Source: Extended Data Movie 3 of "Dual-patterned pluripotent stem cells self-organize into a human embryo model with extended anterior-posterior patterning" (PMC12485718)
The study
The authors pre-treat human pluripotent stem cells separately with anterior (FGF2) or posterior (CHIR99021, a WNT agonist, then CHIR plus retinoic acid) cues, culture the aggregates alone or joined, and film them.

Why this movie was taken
It appears to be the posterior-only (P-only) condition, a comparison for joined aggregates; only green is visible, with no mScarlet colour for anterior cells. RUES2-GLR human embryonic stem cells, posterior pre-treated, are seeded at 4,000 per well in a U-bottom well. Grey is brightfield; green is SOX2::mCitrine, a reporter of SOX2, used as a neural marker but also present in pluripotent cells. Matrigel (5%) and 100 nM retinoic acid are added at 48 h in the standard protocol. One frame every 2 h; the printed clock runs 00:00 to 120:00 (hours). Scale bar 100 µm.

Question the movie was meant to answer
How do the shape of the aggregate and its SOX2 reporter signal change over five days without anterior pre-treated cells?

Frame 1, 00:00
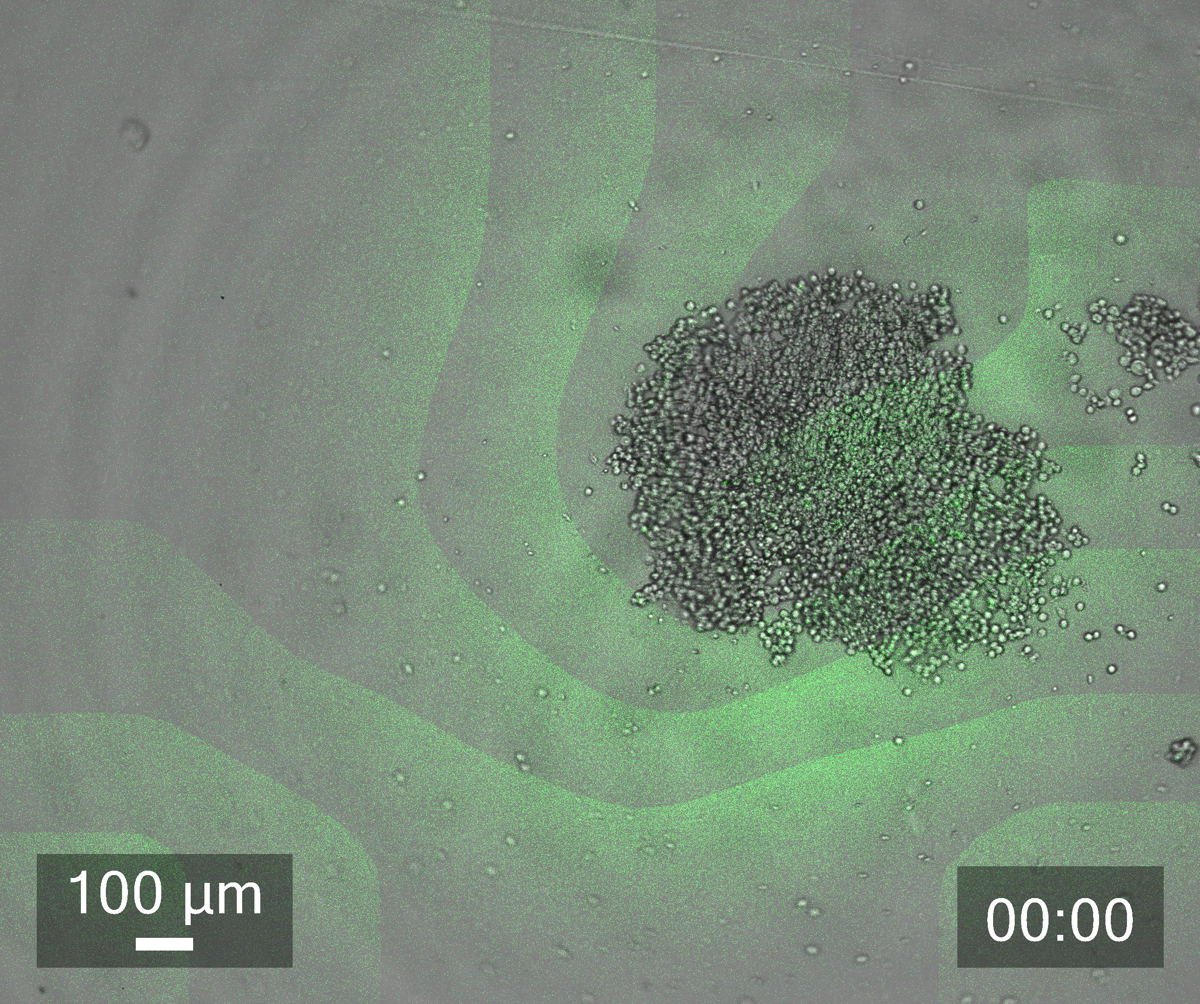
These are human embryonic stem cells steered toward a posterior fate before seeding. WNT activation by CHIR generally pushes pluripotent cells toward a primitive-streak or neuromesodermal-like state, from which both spinal cord and somite-forming mesoderm can arise. Retinoic acid normally shifts that balance toward neural differentiation, and Matrigel supplies basement-membrane proteins that help epithelia polarise and tissues elongate. SOX2::mCitrine reports SOX2, which is shared by pluripotent, neuromesodermal and neural cells, so the signal alone cannot name a fate. Without anterior partners, the movie tests what shape and SOX2 pattern posterior cells can produce by themselves.

At this point the cells are a sediment rather than a tissue. They have settled in the bottom of the well as a loose pile roughly 700–800 µm across, with individual rounded cells still distinguishable, a ragged edge, and a separate smaller cluster and scattered single cells nearby. Nothing shows a smooth, shared surface, so cadherin-based adhesion and cortical tension have probably not yet compacted them. SOX2 level cannot be judged yet: the banded signal runs across cells and empty medium alike, so it is mostly background, and any true reporter expression is weak or hidden beneath it.

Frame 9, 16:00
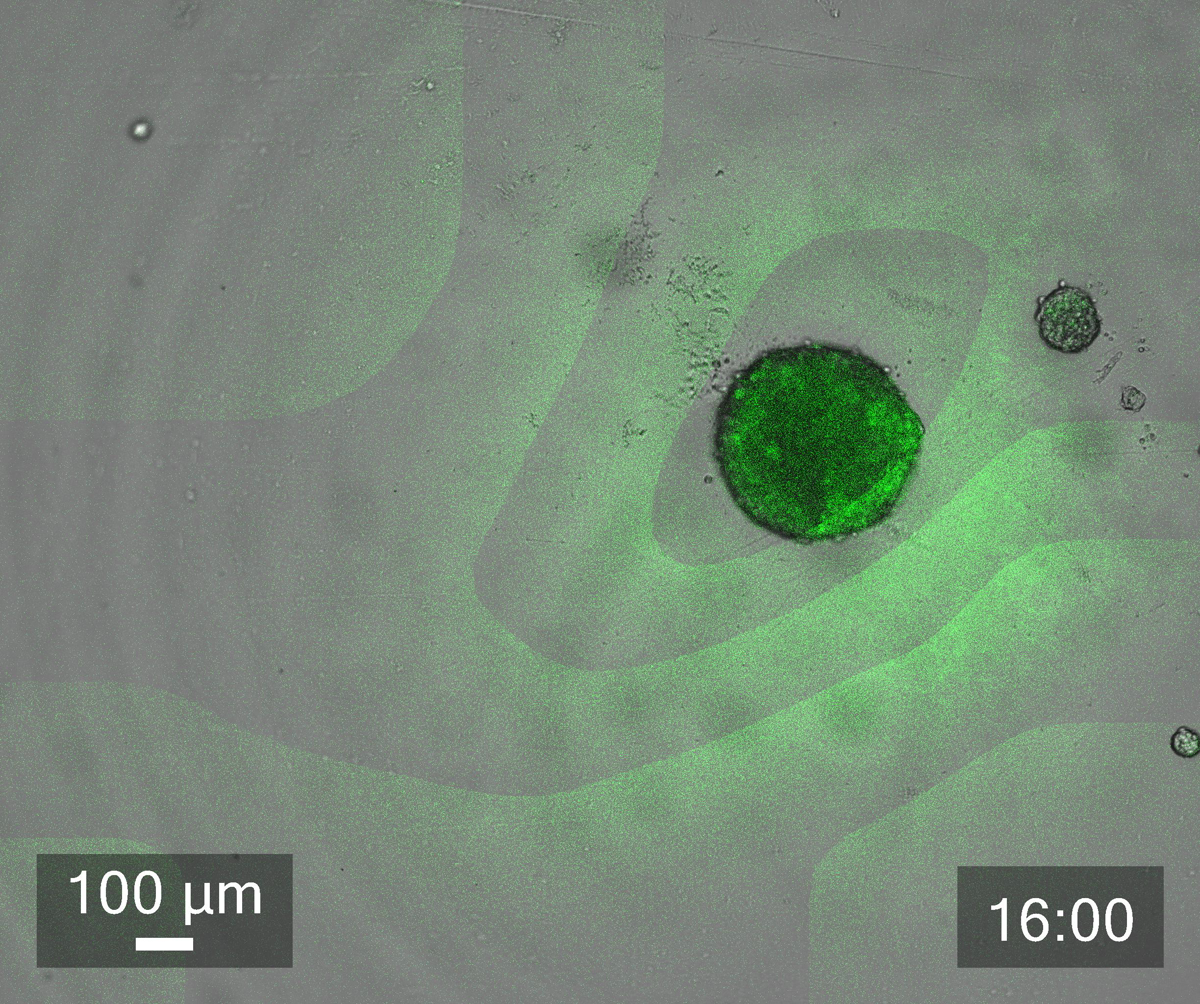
The posterior cells have turned from a sediment into a cohesive tissue, mostly within the first two hours: the loose pile, about 800 µm wide, pulls in to roughly 440 µm, then slowly loses its notches and rounds to about 350 µm. This two-step course fits cells first gripping neighbours, probably through cadherins, then actomyosin tension and cell rearrangement smoothing the surface. The smaller footprint probably reflects cells stacking into three dimensions and packing tightly, not mass loss. The neighbouring cluster rounds up independently without fusing, so compaction needs only local contact.

SOX2::mCitrine now stands out within the aggregate from about 6 h, with brighter patches, suggesting that many posterior cells express SOX2. Whether expression has risen is unclear, since a thicker stack gathers more signal and the background banding still crosses the tissue. The bright lower rim follows such a band, so it is not evidence of patterning. No elongation or lasting axis is visible, before the scheduled retinoic acid and Matrigel.

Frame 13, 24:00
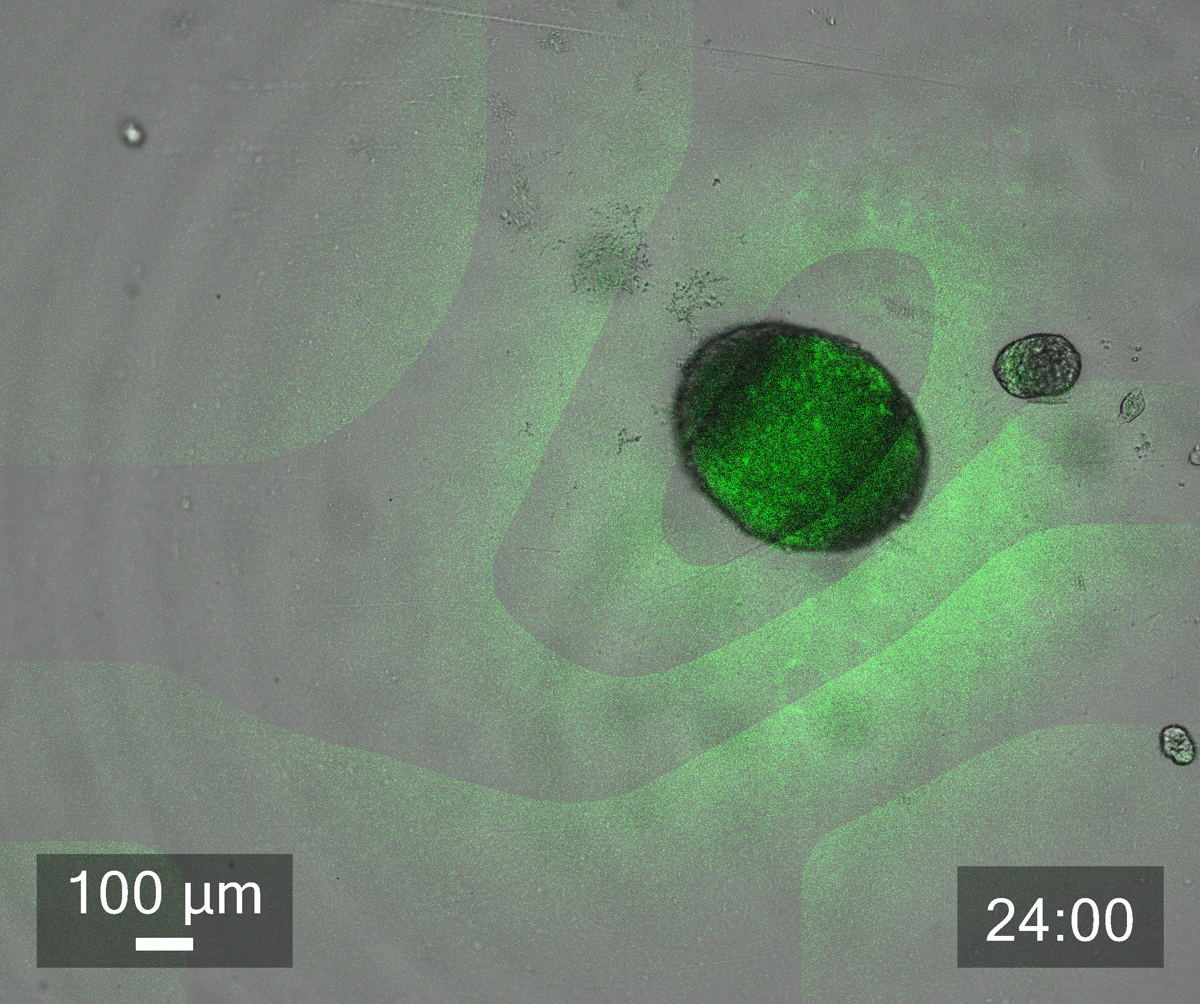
The posterior aggregate has switched from tightening to growing. Its compact sphere, about 350 µm across, expands into a smooth ovoid of roughly 470 by 380 µm, with about 40% more projected area. Nearly half of that gain comes in one step, 18:00 to 20:00, as the body shifts and one rim goes out of focus, so a roll or flattening probably adds to real growth. If depth follows width, the volume would rise by half in eight hours, fast for proliferation alone, since human pluripotent stem cells typically divide about once a day or somewhat faster. Division is likely the main cause over the whole interval, with flattening or internal cavities adding footprint. The neighbouring cluster also enlarges and becomes oval by 24:00 without fusing, so growth does not depend on joining the main mass.

This mild lengthening comes before the scheduled retinoic acid and Matrigel and without anterior cells. It may be an early symmetry break, perhaps reflecting the WNT-primed mesodermal or neuromesodermal state, but the long axis changes direction by about 50 degrees between 22:00 and 24:00. The tissue may be rotating, or the axis may not yet be fixed.

SOX2::mCitrine persists throughout, but its bright and dim regions move between time points and partly follow the background bands, so no stable SOX2 domain is established.

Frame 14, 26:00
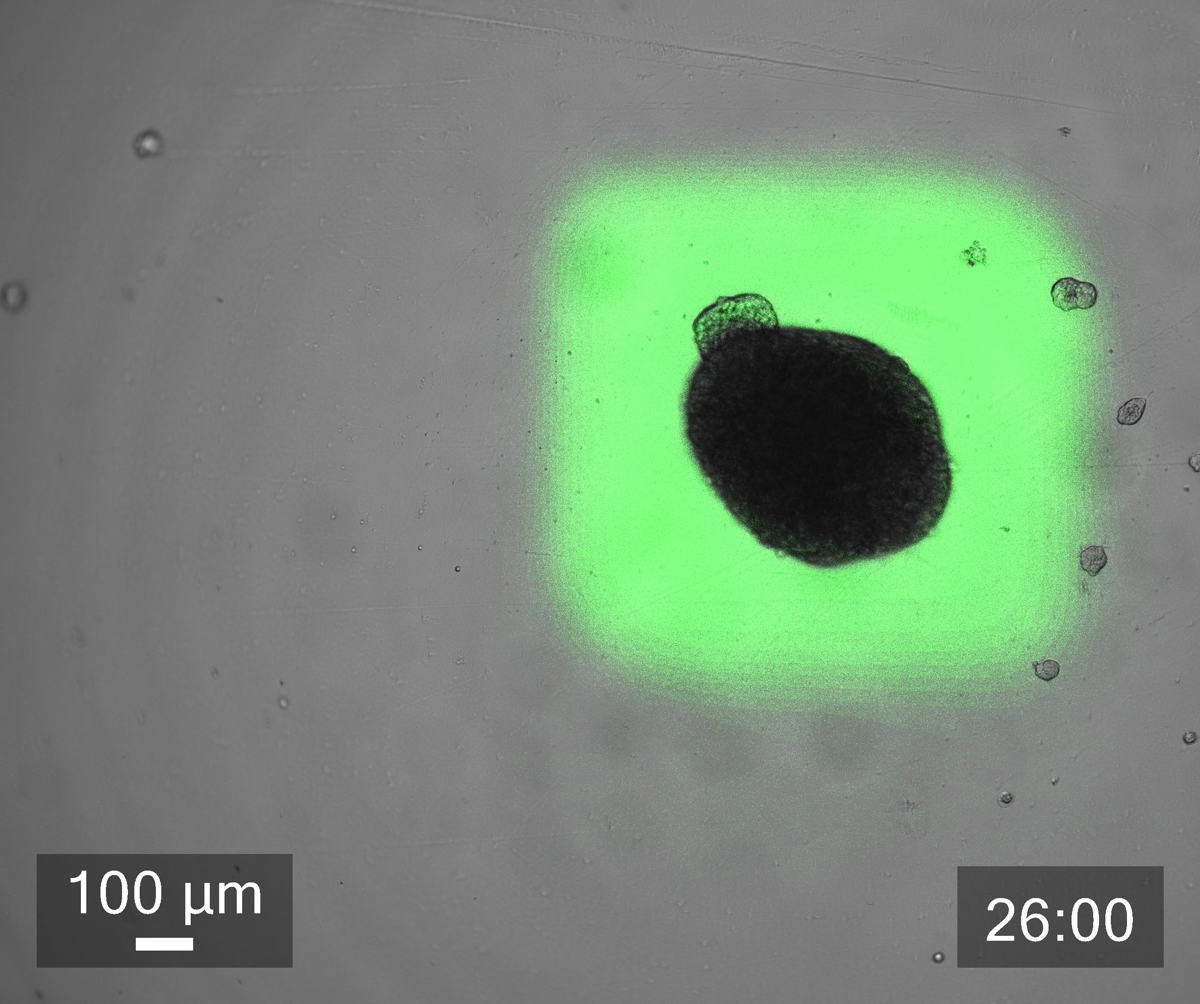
The posterior aggregate keeps growing as one cohesive ovoid: its projected area rises by roughly 10%, and its long axis holds about the same direction as at 24:00. That suggests a slightly more stable axis, though one interval cannot prove it.

A cluster about 150 µm wide now sits against the aggregate's flank. It matches the former neighbour in size, and that neighbour is gone from its old position, so the cluster has probably been carried over rather than budded out. A move of about half a millimetre in two hours, while other small clusters and debris also shift, fits fluid disturbance, perhaps a medium change, better than migration. Cadherins could let the two tissues adhere, but the cluster stays translucent with its own outline, so they touch or overlap without visible fusion.

The interior looks dark only against a newly bright square background. Reporter loss throughout the tissue in two hours is unlikely, since mCitrine is usually long-lived, so SOX2 cannot be compared with 24:00.

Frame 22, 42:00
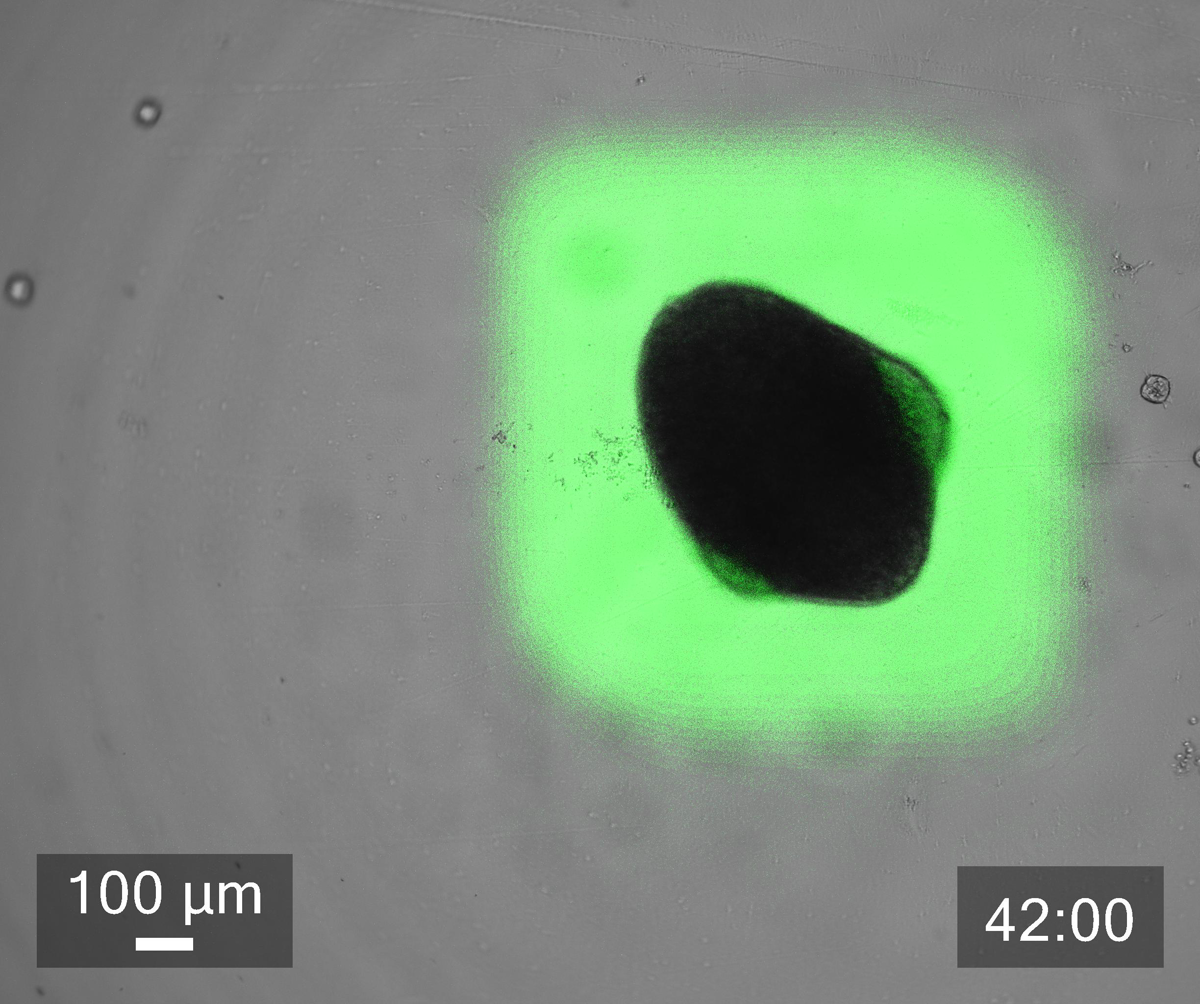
The posterior aggregate is still growing and has now begun to shape its surface locally, before the scheduled Matrigel and retinoic acid. It lengthens from about 500 to 630 µm, with nearly 60% more projected area. If depth follows width, its volume would about double in these 16 hours, so proliferation could supply most of the growth, though flattening or cavities may add footprint. From about 30:00 a translucent strip on its flank begins to rise into a smooth-edged bulge, joined by a smaller one on the opposite side. Both become distinct by 36:00 and persist. They may be thin epithelium over fluid or looser tissue sorting from the dense core; no lumen is resolved.

The bulges keep their positions relative to the long axis as that axis turns back and forth, for example after 40:00, so the aggregate is rotating as a body and the asymmetry belongs to the tissue during these hours. This favours rotation for the earlier axis change too.

The attached cluster loses its separate outline by 28:00; fusion, detachment or hiding behind the aggregate are all possible. Signal in the bulges may be background passing through thin tissue, so they cannot be called SOX2 domains.

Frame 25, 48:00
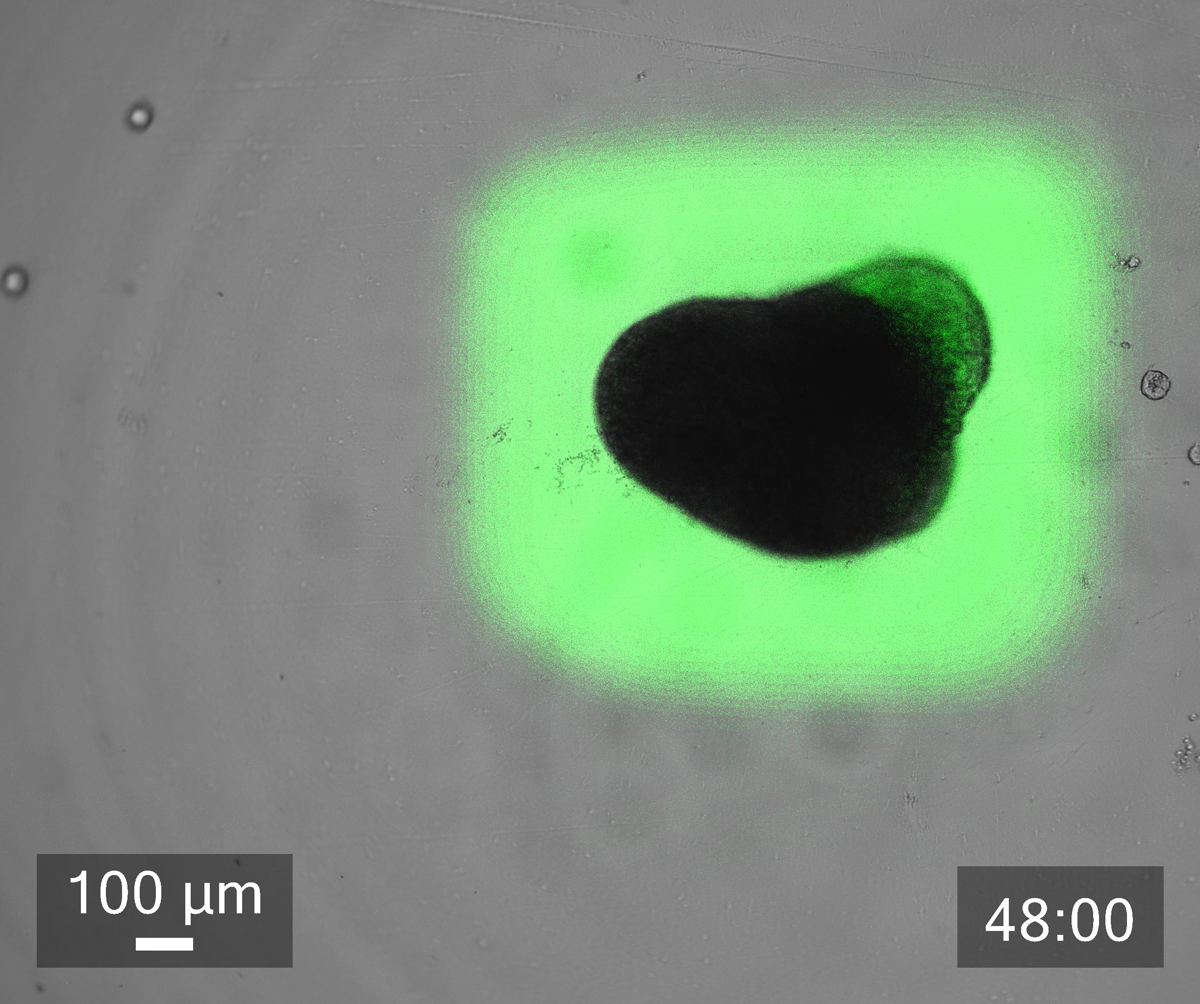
The posterior aggregate is now concentrating its outgrowth on one side. Its main translucent bulge swells gradually to 46:00, then by 48:00 forms a rounded lobe over 200 µm across, with a shallow saddle separating it from the dense, blunt end. The lobe has a thin, defined rim and a graded border with the core, which fits an epithelial-like wall around fluid or looser tissue, though no lumen is resolved. Local proliferation, fluid accumulation or cell rearrangement could drive it. Projected area rises only by about 15%, so much of this is reshaping.

The dense end and lobe turn together, so the body is still rotating. Some of the final jump may be a roll that brings more of the lobe into profile. The smaller opposite bulge fades by 46:00 and is gone at 48:00, absorbed or rolled out of view, so only the larger one proves lasting.

This shape emerges before any effect of the scheduled retinoic acid and Matrigel could be expected. Background still prevents reading SOX2 in the lobe.

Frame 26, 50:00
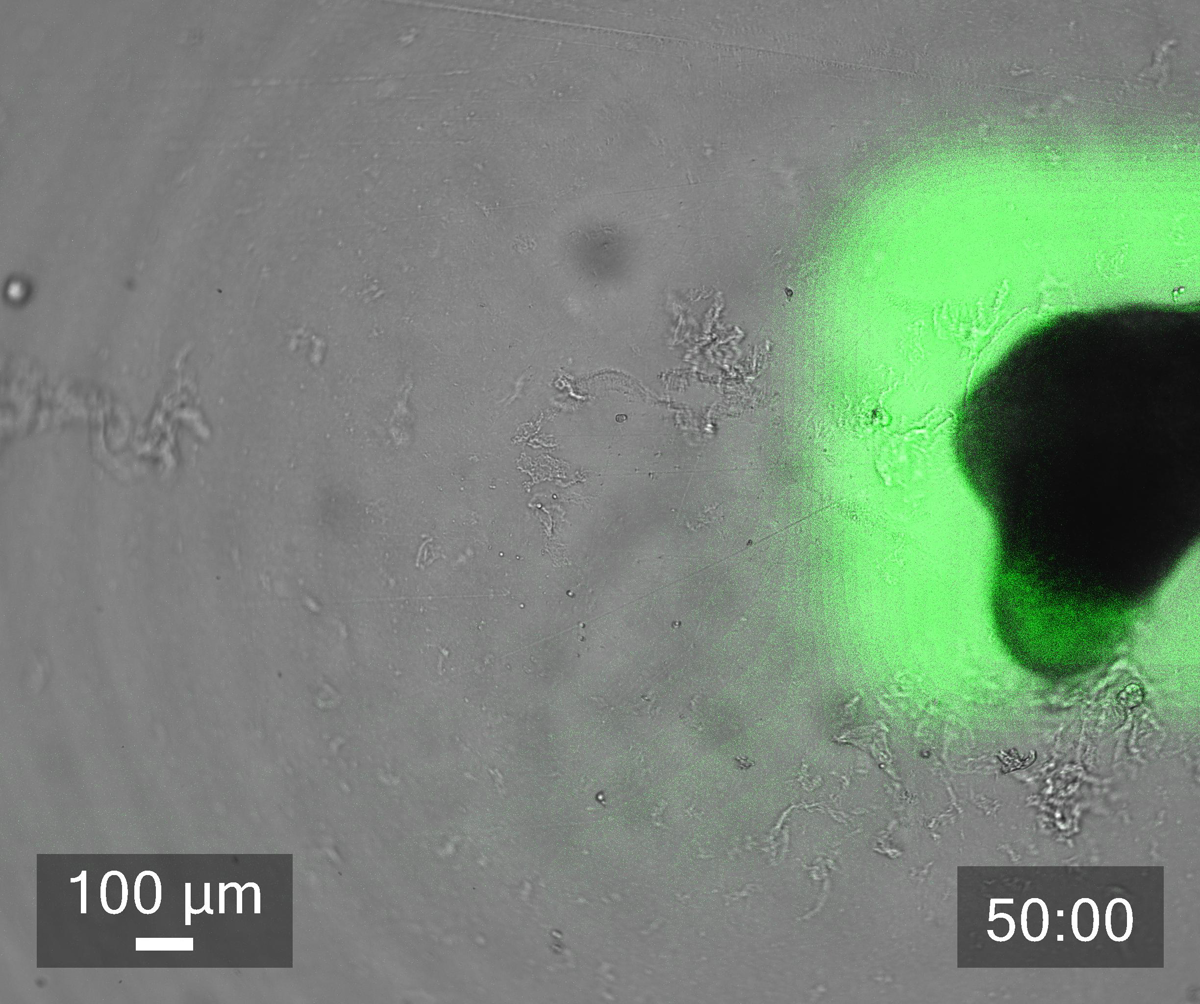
The posterior aggregate has probably just received its scheduled Matrigel and retinoic acid. Fine, branched wisps now lie across the well, far from the tissue as well as against it, which fits basement-membrane proteins gelling into strands better than cell protrusions. The aggregate has shifted about 600 µm and turned, so it is partly out of view. So abrupt a move, with the free clusters displaced too, points to fluid disturbance rather than migration.

The translucent lobe survives this handling as a rounded protrusion roughly 250 µm wide, still joined to the dense core. It is therefore an integrated part of the tissue. Its sharper saddle could be a new viewing angle, so I would not call it growth or a response to the additions. Retinoic acid may already be changing transcription, but no fate change is visible.

The bright square follows the aggregate while marks on the well stay put, so it is probably an acquisition or processing effect, and SOX2 remains unreadable.

